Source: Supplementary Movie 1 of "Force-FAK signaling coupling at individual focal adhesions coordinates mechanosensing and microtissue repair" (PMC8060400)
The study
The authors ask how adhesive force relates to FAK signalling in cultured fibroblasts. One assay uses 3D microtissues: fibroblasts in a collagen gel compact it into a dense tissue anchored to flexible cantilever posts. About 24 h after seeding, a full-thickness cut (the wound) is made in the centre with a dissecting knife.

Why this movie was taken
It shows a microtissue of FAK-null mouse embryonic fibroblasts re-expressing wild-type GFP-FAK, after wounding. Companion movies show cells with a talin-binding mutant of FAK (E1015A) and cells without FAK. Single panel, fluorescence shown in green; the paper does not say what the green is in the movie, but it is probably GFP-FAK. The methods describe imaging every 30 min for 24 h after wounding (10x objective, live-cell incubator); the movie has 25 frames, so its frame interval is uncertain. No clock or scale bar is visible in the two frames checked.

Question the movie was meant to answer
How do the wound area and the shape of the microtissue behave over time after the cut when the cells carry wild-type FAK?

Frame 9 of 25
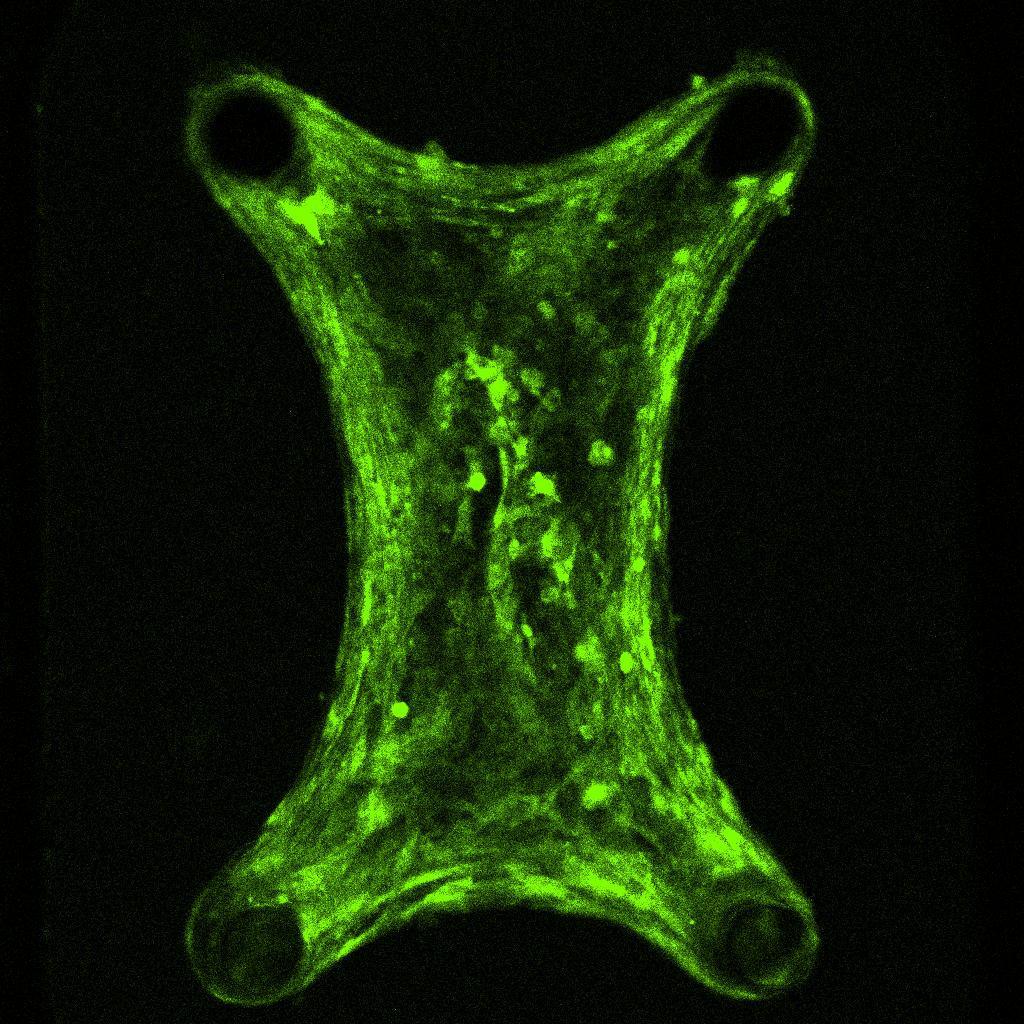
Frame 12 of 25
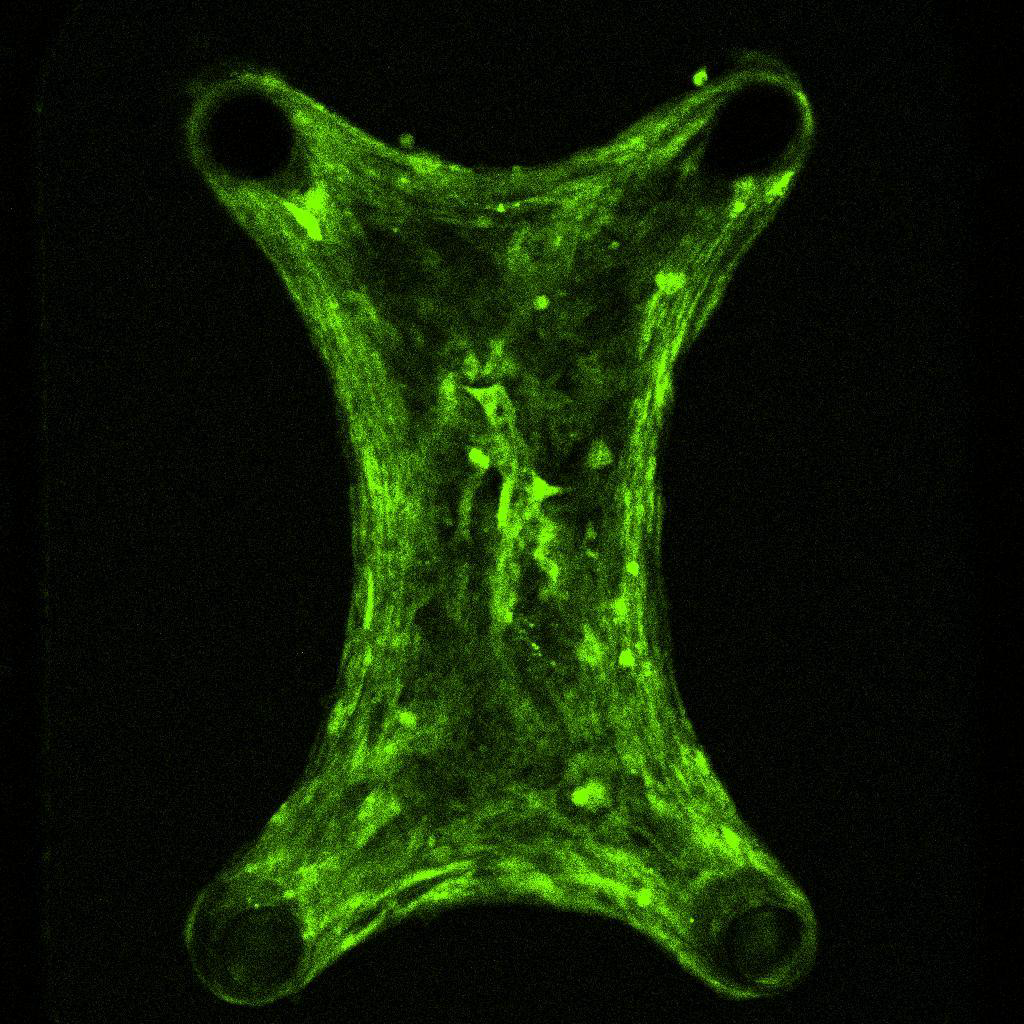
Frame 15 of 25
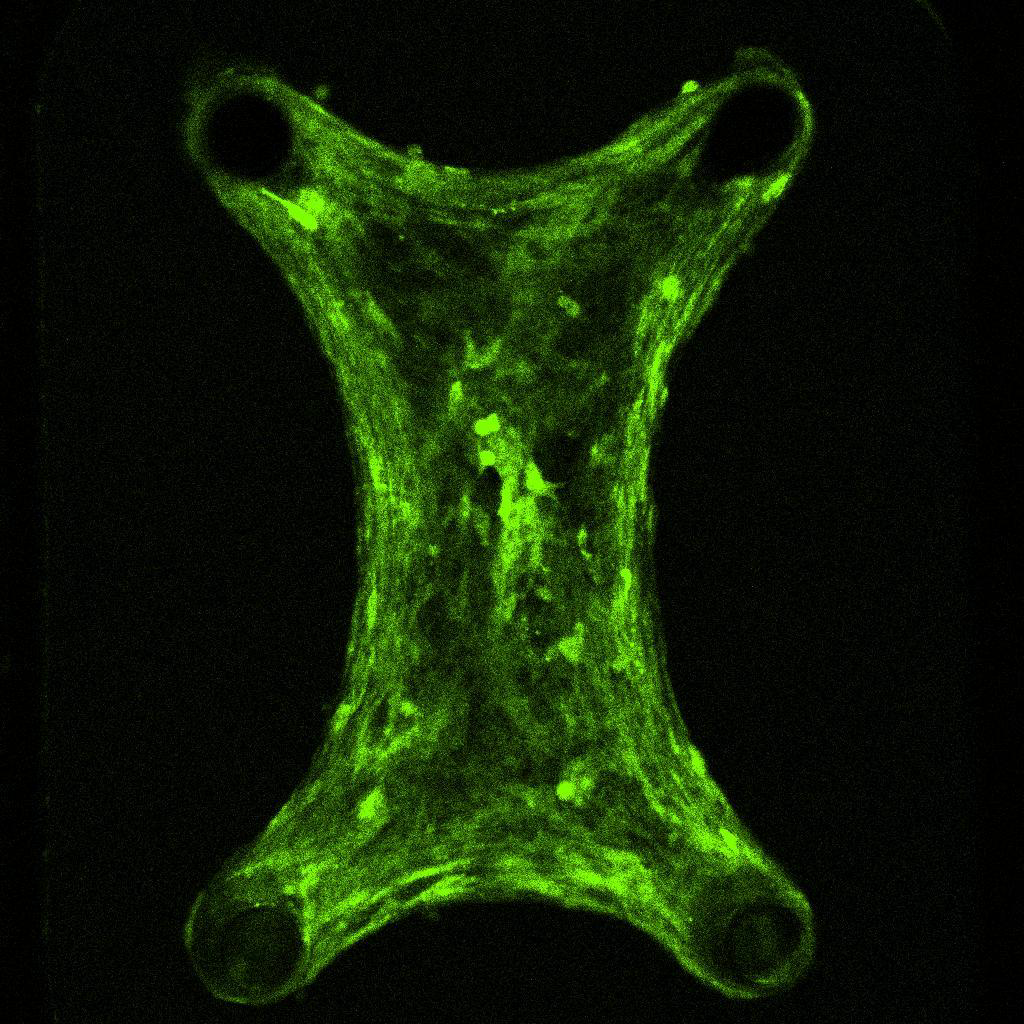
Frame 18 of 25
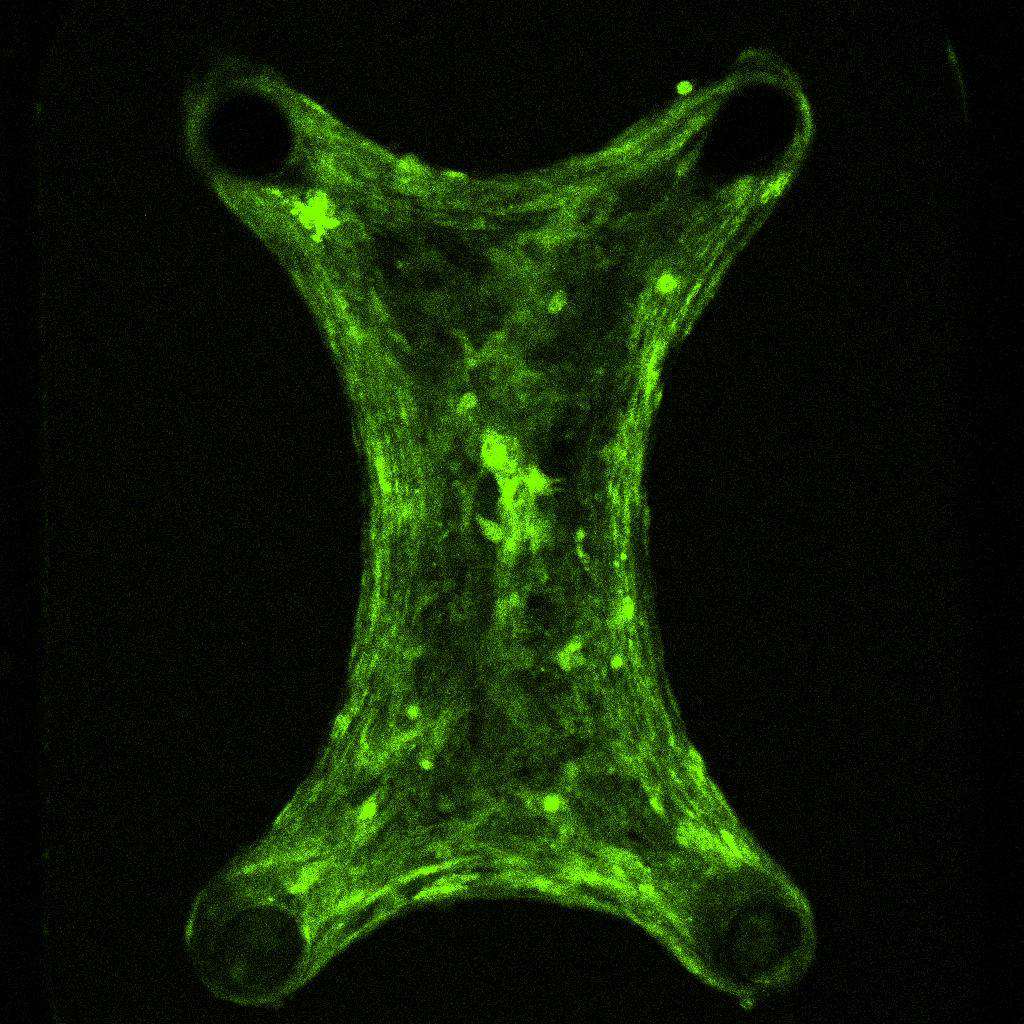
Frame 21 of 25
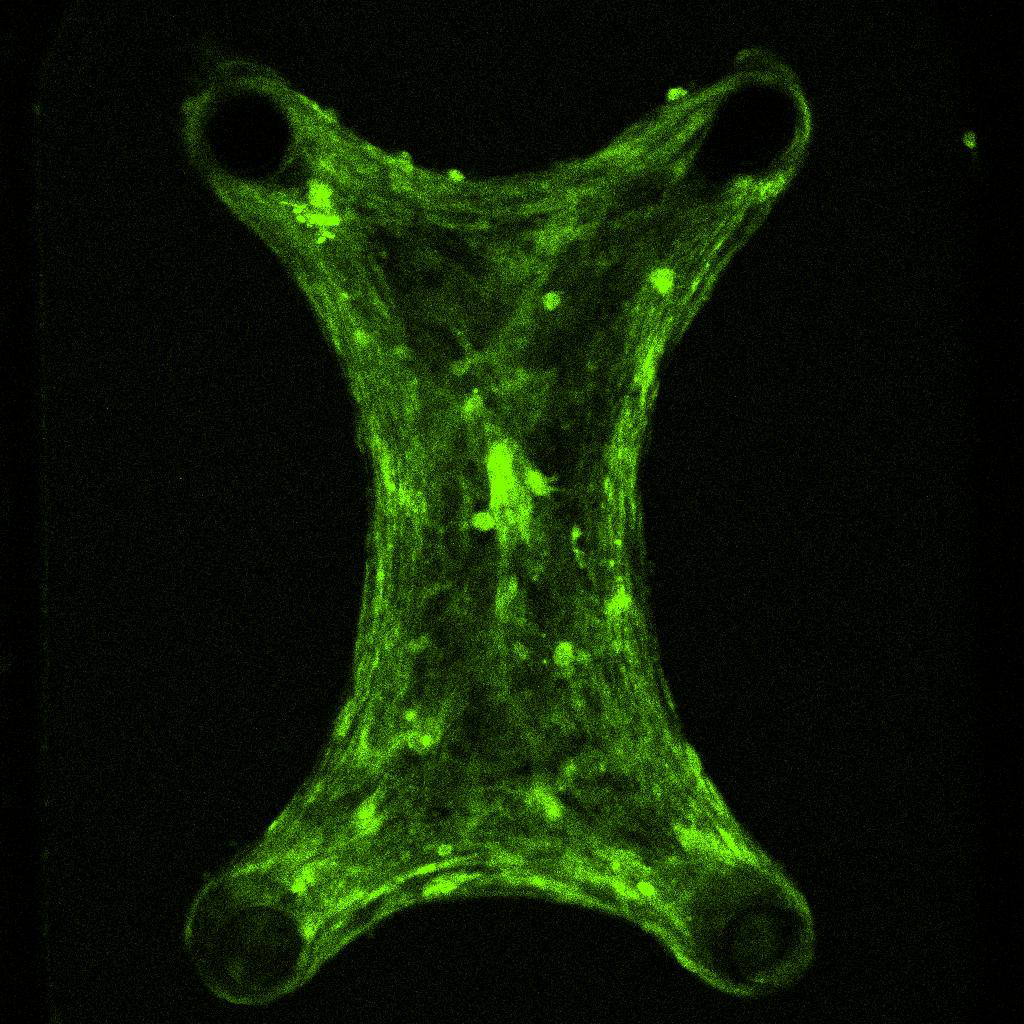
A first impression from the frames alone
The bridge forms along the tension axis, then collapses lengthwise into a compact cell mass. Frames: by frames 10-12 the repair is a long column aligned with the side bands, spanning more than half of the close-up height. By frames 18-25 it is a stubby wedge well under half that length, though the four posts stay put and the waist still narrows. Head and tail both withdraw toward the middle, and a thin straight strand remains where the tail lay. Knowledge: sustained uniaxial tension normally elongates and aligns fibroblasts, so shortening of a bridge along the tension axis is unexpected. Inference: the column may be a cohesive cell cord lying on or in the gap and weakly integrated with the collagen. Once the collagen carries the load, it could draw up like a dewetting aggregate. 'Filled' and 'mechanically healed' may therefore be different stages. Loss of dim, spread tail cells from focus could exaggerate the shortening.

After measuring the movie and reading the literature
Healed wound's cell column shrinks lengthwise to a clump
In one lab-grown fibroblast tissue, the bright column of cells filling a closed cut shortens to about a third of its length while the tissue's side bands do not shorten, apparently continuing the slow inward pull already present during closure while part of its lower end fades in place.

One filled wound in one tissue carries this finding, and neither companion wound closed, so it cannot be repeated here. No z-stack, collagen or nuclear channel is available; the mechanism is untested.

When fibroblasts close a cut in a suspended collagen tissue, gap area stops being informative once the gap is filled. In the WT-FAK movie the filling keeps changing. Its thresholded length falls from about 240-260 px (frames 10-13) to 87 px (frame 25), aspect ratio from 3.3 to 1.1, with both ends moving inward. Artificial dimming or uniform blur of early frames does not reproduce this. Less threshold-dependent measures give a smaller change: axial spread falls from 60 to 51 px between frames 13 and 25, and a permissive threshold gives 56% of the starting length.

Posts and side bands barely move along the axis, while features on the column converge by about 30%; the flow method recovers a known synthetic strain. The object shortens more than its features converge. A visible reason is that around frames 15-18 the lower end separates, dims and stays as a thin strand. Total excess signal falls 26-41%. Inward movement and loss in place are therefore mixed in an unknown ratio.

"Forms, then collapses" implies a new process after closure. Time-resolved strain does not show one: after a fast early phase that is partly measured across the empty hole, the midline converges at about 1.4-1.8% per frame from frame 5 to 21, through closure near frame 9, and then slows. The open E1015A wound converges at 0.9-1.5% per frame over the same interval; FAK-null tissue hardly does. The simplest reading is that an inward pull already present during closure continues on the cells gathered there. Column tension was not measured, so shortening does not contradict stretch-induced elongation. A weakly anchored cell cord is plausible because the parent study found late filling to be collagen-free and on fibronectin, but it remains inference.

The source paper's wound figures, Fig. 5 and Supplementary Figs 10-12, stop at gap area or cell motility, and its fixed WT tissue shows no obvious clump. The nearest paper, Sakar et al., reports vertical thickening after closure; free fibroblastic rods are known to shorten. What remains new is the in-plane shortening inside a healed tissue, seen once. The decisive test is z-resolved nuclei, collagen and fibronectin through closure in several WT tissues, with early and late cuts across the column. If tail nuclei stay put, the shortening is largely optical; if they travel relative to collagen, the cord is mechanically distinct.

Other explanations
1. A new dewetting-like collapse after collagen takes the load, 15%. For: column rounds to aspect 1.1, brightens and outpaces neighbouring tissue. Against: no rise in strain rate after closure and comparable convergence in an open wound. Load and cohesion unmeasured; N-cadherin knockdown did not impede closure in the parent assay, in 3T3 cells.
2. Mostly optical or in-place loss (cells spread, dim, die, leave focus), 20%. For: signal falls 26-41%, axial SD plateaus f16-23 while the thresholded length keeps falling, tail strand stays. Against: bleaching and uniform-blur simulations fail; bright parts visibly move inward. Local focus loss cannot be tested.
3. Dead cells or debris swept together, 5%. For: rounded bright cells join the head at f13-17; necrotic remnants and compacted edges reported in the laser-ablation model. Against: elongated, branching cells; no viability stain.
4. Equal shortening of surrounding tissue: came out against for the side bands (about 0). Tissue immediately beside the column does shorten somewhat, mostly 0 to -0.12.

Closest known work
PMC4799373 (Sakar 2016, opened by passages), nearest: same assay; contraction phase, then cells and fibronectin fill a collagen-free gap, then the region thickens vertically. What is left as new: in-plane lengthwise shortening of the filled column to a clump after closure, in one tissue; I did not view that paper's movies, which may show it.
PMC10017124 (Griebel 2023, opened by passages): damaged matrix cleared and edges compacted in laser wounds of the same model, before closure.
PMC6308197 (opened by passages): scaffold-free fibroblastic rods shorten within 24 h and cites the same for normal human fibroblasts; no wound or surrounding tissue.
PMC7817247 (abstract only): endothelial-fibroblast wound closure, not tested further. Searches for dewetting or retracting cords found no closer case.

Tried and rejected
Bleaching, threshold choice and uniform defocus as sole causes. Drift or post motion. Re-opening: an apparent late hole has its box at the ROI edge, where the tissue margin recedes; in a central window at most 419 px lie below 0.2 after f9 versus 26197 at f1. Acceleration at closure: not found. A first version of the time-resolved test returned no output and was rerun. Comparison of filled columns across genotypes was impossible.

